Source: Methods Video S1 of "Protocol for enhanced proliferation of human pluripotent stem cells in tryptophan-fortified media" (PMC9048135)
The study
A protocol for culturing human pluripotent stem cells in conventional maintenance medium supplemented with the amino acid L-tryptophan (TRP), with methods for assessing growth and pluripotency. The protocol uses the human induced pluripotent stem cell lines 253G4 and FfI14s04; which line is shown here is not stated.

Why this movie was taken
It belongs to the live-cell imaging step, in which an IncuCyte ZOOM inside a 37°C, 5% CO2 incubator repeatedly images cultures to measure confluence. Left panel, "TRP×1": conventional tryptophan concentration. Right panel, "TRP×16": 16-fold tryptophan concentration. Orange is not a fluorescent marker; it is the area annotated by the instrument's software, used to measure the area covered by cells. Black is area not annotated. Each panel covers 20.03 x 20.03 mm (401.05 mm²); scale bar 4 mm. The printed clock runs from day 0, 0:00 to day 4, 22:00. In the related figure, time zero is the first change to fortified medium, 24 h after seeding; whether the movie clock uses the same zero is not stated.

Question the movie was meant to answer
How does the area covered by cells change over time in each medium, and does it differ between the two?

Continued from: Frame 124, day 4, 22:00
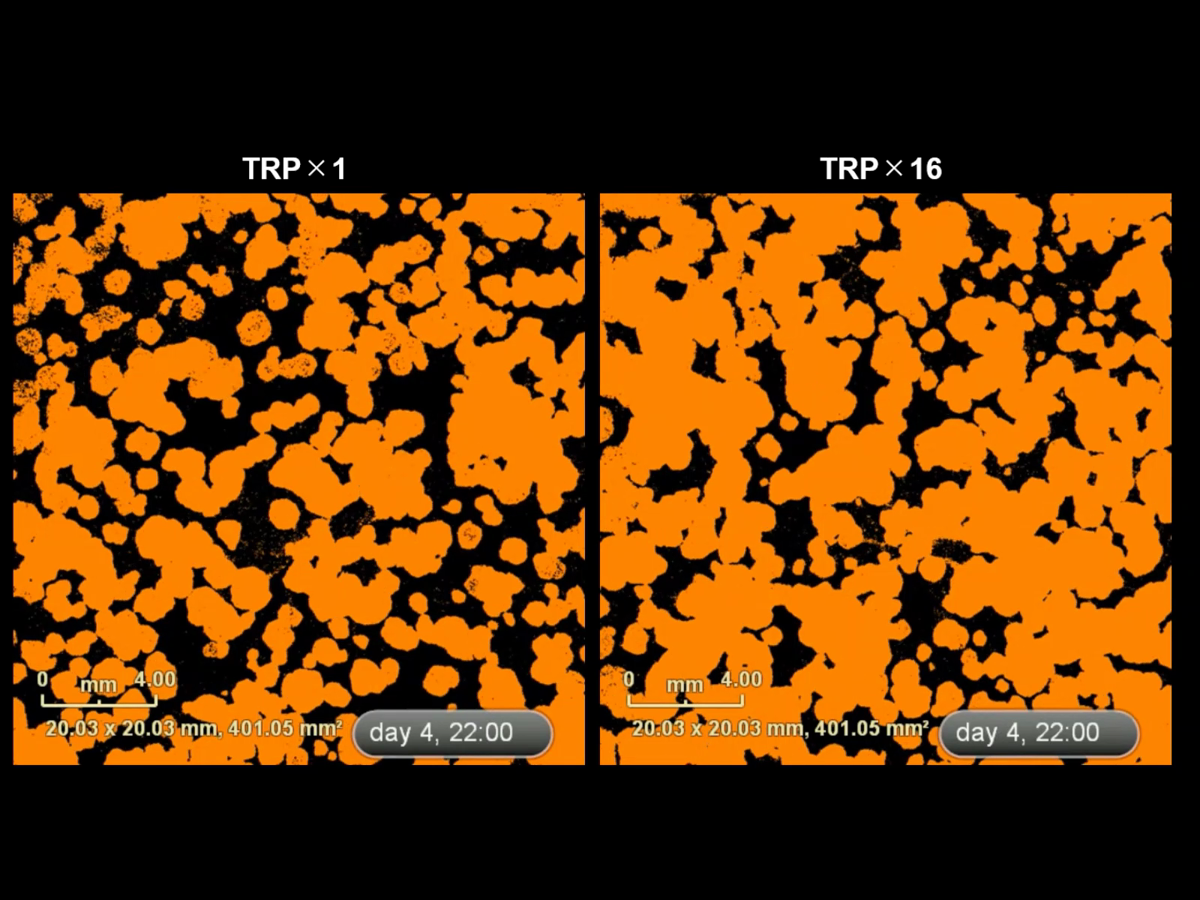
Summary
Human induced pluripotent stem cells adhere to the dish, divide, and hold together through E-cadherin (known from other work), so separate islands widen into epithelial colonies and merge. At day 0, 0:00 each well held well over a thousand small islands, with more area already covered in TRP×16. Islands became rounder during the first six hours while gaining about a fifth in area, then broadened in place, roughly doubling by day 1, 0:00. Many tiny marks vanished in one step before day 1, 11:00, probably at a medium change. TRP×16 neighbours were touching by day 1, 23:00, formed chains by day 2, 16:00 and sheets by day 3, 16:00. TRP×1 followed the same course roughly half a day behind. By day 4, 22:00 TRP×16 covered about three-quarters of the dish with pointed bare gaps, while TRP×1 was a looser set of fused sheets. The kymograph, which crosses the right-hand TRP×1 cluster, shows colonies staying put, widening and joining late. Division probably drove most of the expansion, although the mask sometimes missed colony interiors and later recovered them.

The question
Covered area rose in both media and was higher in TRP×16 throughout: about 1.4% against 1.1% at the start, 45% against 30% at day 3, 16:00, and 75% against 62% at day 4, 22:00. TRP×1 lagged by about 9 to 14 hours. Whether tryptophan caused the difference is only partly answered, because TRP×16 was ahead at day 0, 0:00 with more large islands. On the first day, isolated islands of similar size grew about 2.8-fold in TRP×16 and 2.5-fold in TRP×1, which fits a small benefit. From day 1, 23:00 onward, isolated TRP×16 colonies grew no faster, and the relative lead fell from roughly 1.7-fold to 1.2-fold. Earlier work with this cell type did find higher confluence and cell counts with added tryptophan (PMC7878994), but one well per medium cannot show it here. Speckled interiors at day 2, 16:00 and day 3, 16:00 distort the measurement, and shrinking free space late limits it. Replicate wells, normalised to starting area, would be needed.

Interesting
1. Colony interiors drop out of the mask and return within hours, most strongly around day 2, 22:00. Cells are very probably still present; the reason, whether changing epithelial texture, crowding or optics, is uncertain. Raw phase images with live nuclear labelling and a death dye would separate these.

2. Persistence depended steeply on island size. By day 1, 11:00 about half of the isolated marks that began near 40 µm had gone, but only one or two percent of those at 80 µm or more. Survival may depend on group size through cell contacts, which improve survival of plated human embryonic stem cells (PMC4110749). I am moderately sure, because most losses came in the step when debris was probably washed away, although some small marks faded before it. Tracking islands by starting cell number, with caspase reporting and a ROCK inhibitor, would test this.

3. Isolated colonies gained the same proportion whatever their size: about 2.3-fold in the 17 hours to day 2, 16:00, and 2.0- to 2.2-fold in the following day. This suggests division throughout the colony, since edge-only growth should slow proportionally as colonies enlarge. Confidence is moderate: many colonies were followed, but spreading also adds area. EdU labelling mapped from centre to margin would test it.

